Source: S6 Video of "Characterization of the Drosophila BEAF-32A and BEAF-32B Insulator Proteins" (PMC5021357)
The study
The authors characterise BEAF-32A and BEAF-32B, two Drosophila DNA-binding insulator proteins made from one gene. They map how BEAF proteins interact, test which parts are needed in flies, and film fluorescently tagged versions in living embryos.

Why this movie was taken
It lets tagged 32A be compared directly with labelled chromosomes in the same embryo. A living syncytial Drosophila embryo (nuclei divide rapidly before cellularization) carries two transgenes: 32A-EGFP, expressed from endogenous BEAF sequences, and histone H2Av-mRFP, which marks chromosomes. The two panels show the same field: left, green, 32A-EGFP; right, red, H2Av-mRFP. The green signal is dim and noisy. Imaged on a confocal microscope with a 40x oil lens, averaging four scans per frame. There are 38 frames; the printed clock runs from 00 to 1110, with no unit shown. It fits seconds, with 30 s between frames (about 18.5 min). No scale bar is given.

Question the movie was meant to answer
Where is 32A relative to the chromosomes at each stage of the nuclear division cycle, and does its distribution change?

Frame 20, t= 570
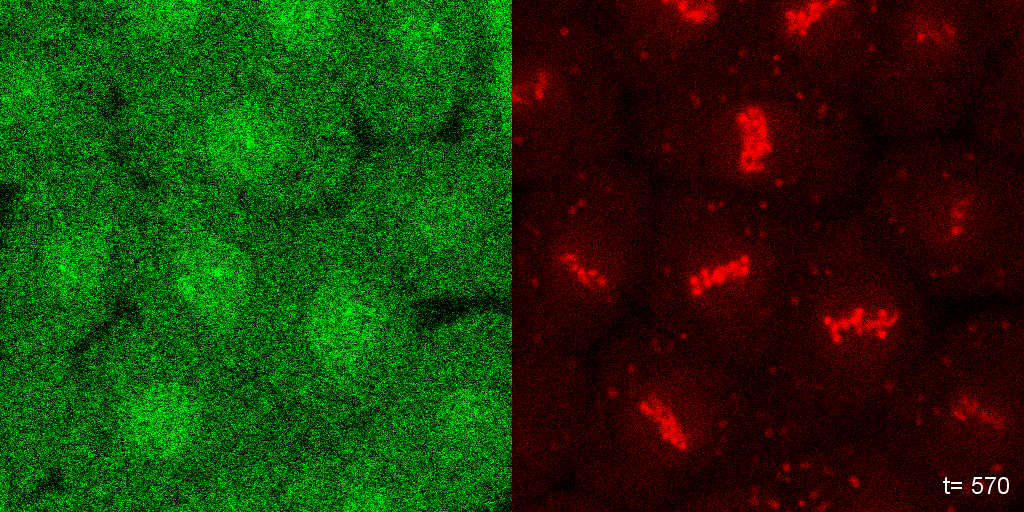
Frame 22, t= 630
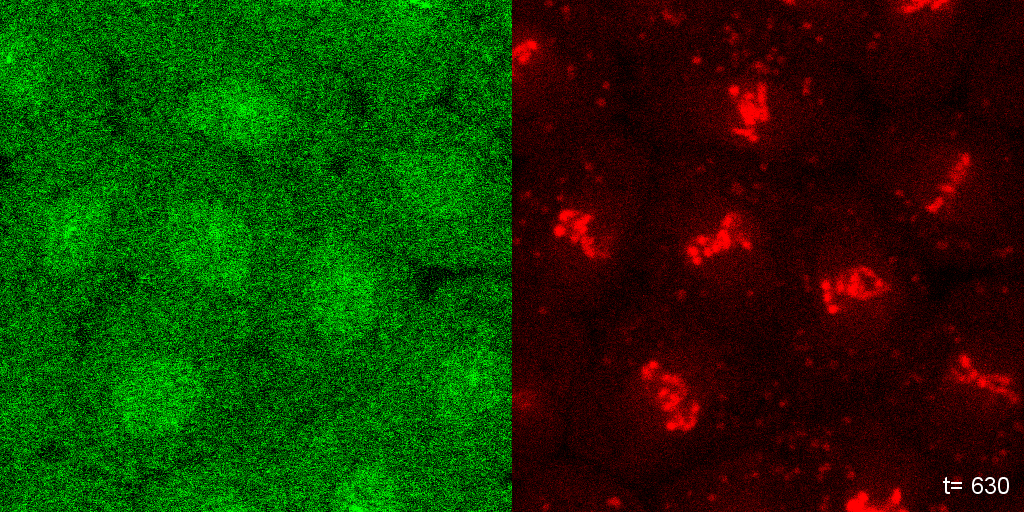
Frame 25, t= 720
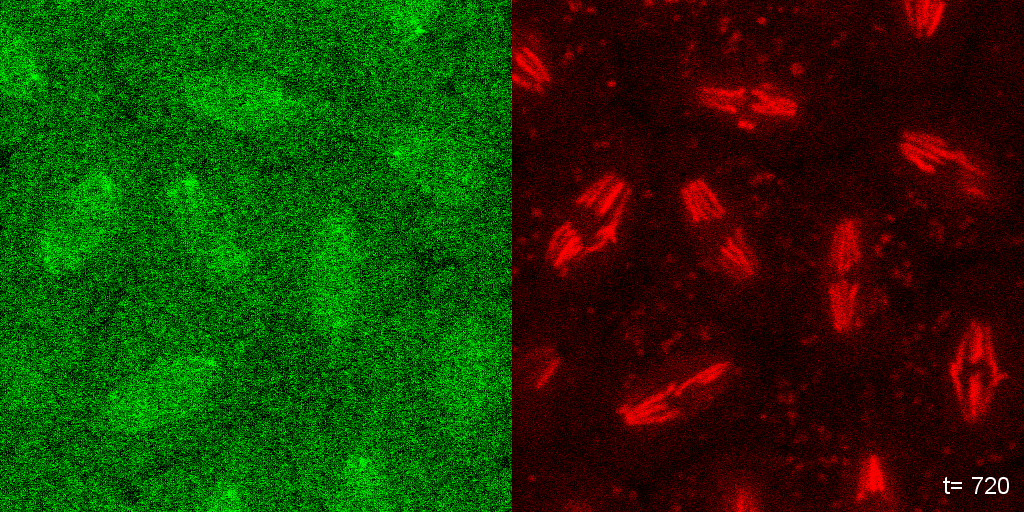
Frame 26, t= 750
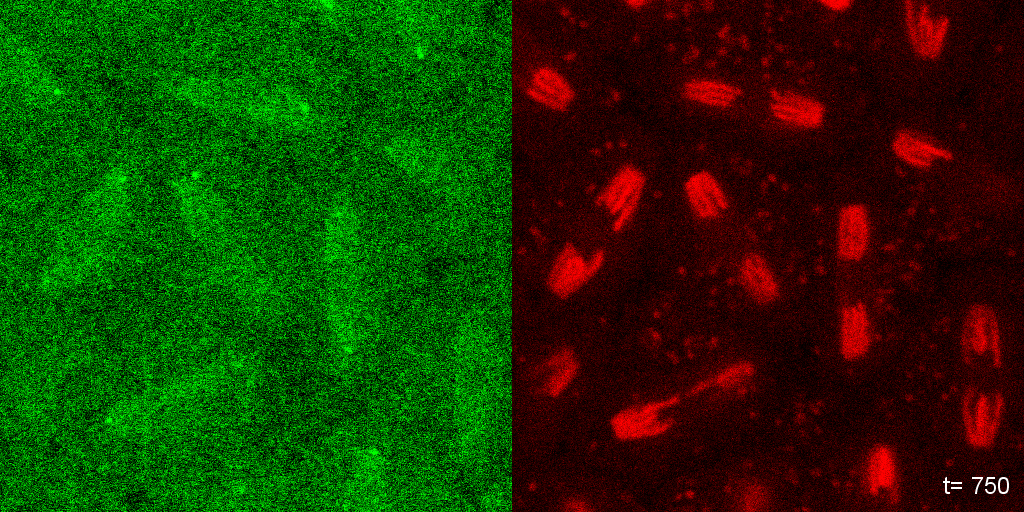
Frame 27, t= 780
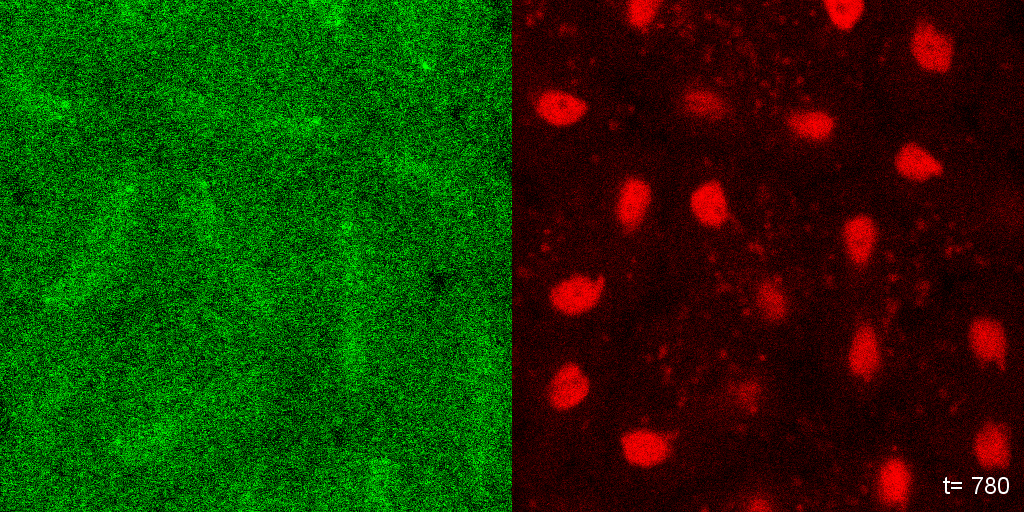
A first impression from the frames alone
A few bright 32A spots travel as centromere-near chromosomal sites while most 32A looks unbound. Seen: small 32A-EGFP spots lie within the H2Av plates in metaphase, then usually one per set at the leading edge in anaphase, fading into the young nuclei. Inference: centrosomes are already polar in metaphase, so a chromosomal site near centromeres fits best. About one spot per set suggests clustered centromeres or a few repeat blocks rather than the many dispersed arm sites expected of an insulator protein. The signal is noisy and single spots cannot be followed through every frame.

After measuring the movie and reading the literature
Insulator protein spots ride near fly centromeres
In two filmed early fly embryos a small share of the DNA-binding protein BEAF-32A forms one or two bright dots near the leading edge of separating chromosomes, which the authors already report as probable centromere or kinetochore spots.

First, what could not be tested: none of these movies has a centromere, kinetochore, satellite or centrosome marker, or a DNA-binding mutant. The molecular identity of the spots is inferred from position alone.

In this syncytial embryo most 32A-EGFP is a haze filling the mitotic spindle region. A few small spots stand above it. In anaphase and telophase I measured 36 views of 18 chromatid sets. A clear spot appeared in 16 views, from 10 of 18 sets, and all 16 lay 3-12 pixels inside the poleward edge of H2Av. Surrogates that keep the haze but scramble the noise predict about one spot in 36 views, scattered in position; dark counterparts were 0 of 36. Twenty views showed no clear spot. Metaphase is weaker: plates carried detections in frames 19-21 and 23 but none in 22 and 24.

S4, another 32A-EGFP embryo, shows the behaviour far more clearly: spots in mid-spindle split, lead to both poles, mostly vanish in interphase and return at the next division. S3, a third 32A embryo, shows no consistent spots, although spots planted at S4 contrast were recovered 36/36 in each tested frame. So the spots occur in two of three syncytial 32A embryos, in line with the authors' 'occasionally'. The 32B movie S5 gave no spots, but planted spots were also missed there (1/36 and 6/36), so I cannot confirm 32A specificity.

The best reading is a centromere-proximal chromosomal site. A centrosome should lie beyond the chromatin in anaphase, and no spot did. Kinetochore protein and neighbouring satellite DNA remain open. S6 fits one spot per spot-bearing set. S4 often has two: 63 of 109 views, or 44 of 95 at a stricter threshold, never three or more. This leans towards a few loci over one cluster of all centromeres, without proving it. Whether the haze is unbound or spindle-associated was not tested.

The paper already reports this. The legend of S3 Fig, showing this same embryo, describes the plate spots and pole-proximal tips and proposes centromeres or kinetochores. The text gives two to four spots, never for 32B, and Fig 5F marks them. Distances, rates and controls are what I add.

A weak lead is that spot number may differ between embryos, as a sex-linked or polymorphic repeat block would cause; the X-linked 359-bp block is a precedent for a chromosome-specific focus. With one embryo per class it is only a hypothesis. The finding is sound but published, so it scores low.

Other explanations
1. Centrosome/spindle pole (about 5%). For: polar in anaphase. Against: 0 of 22 spots at z>4 outside the H2Av edge; mid-spindle at S4 metaphase. No centrosome marker.
2. Kinetochore protein association rather than DNA (about 25% within the chromosomal reading). For: position, mitosis-only. Against: only 1-2 foci per set; absent in S3. Not excluded.
3. All centromeres clustered in one focus (about 20-25%). For: single spots in S6; 46 of 109 S4 views single. Against: S4 doublets.
4. Noise in the bright spindle (under 3% overall). For: S6 spots only z 4.5-7; 2.5% of surrogates reach threshold. Against: 16 of 36 versus 0.9 expected. Individual metaphase spots could still be noise.
5. Bleed-through from H2Av (under 2%). Against: S4 carries no red label; H2Av has no matching spots.
6. EGFP or transgene aggregate (about 5-8%). For: embryo-dependent, and 32B carries another tag. Against: symmetrical segregation in S4. Untested.
32A versus 32B specificity: rests on the authors' statement. My S5 zero is uninformative because full-contrast planted spots were recovered in only 1/36 and 6/36.

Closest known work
Nearest: PMC5021357 (source; opened): same embryo, spots, timing and centromere/kinetochore inference. Left as new: only edge distances, detection rates, noise and planted-spot controls.
PMC2760206 (opened, passages): X-linked 359-bp satellite block in embryos, TopoII occasionally slightly enriched at anaphase; same kind of chromosome-specific pericentromeric focus, different protein, DNA identified.
PMC11734925 (opened, word search): D1/Prod chromocentre proteome; no match for BEAF or insulator.
PMC7368049 (opened, passages): BEAF-32 at promoters of heterochromatic genes by ChIP; no mitotic foci.
PMC2797089 (opened, passages): embryo insulator maps; the centromere hit concerns CP190.
Abstracts only: PMC2605929, PMC3527277, PMC6382350.

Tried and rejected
Centrosome position: rejected by edge distances. Noise: rejected by surrogates and negative blobs. Shifted-mask test: kept but judged lenient. One spot per set as a general rule: rejected by S4. S5 as a negative control: dropped after the planted-spot test failed. S3 absence: earlier blamed on compression, now accepted as real for spots of S4 contrast (36/36 recovered in each of three frames), not for dimmer ones. S7 spot counts: unusable, the detector fires on nuclei (19-65 red peaks per frame). Best-frame figure of 18 of 22 doublets replaced by all frames. A check partly failed and was rerun.

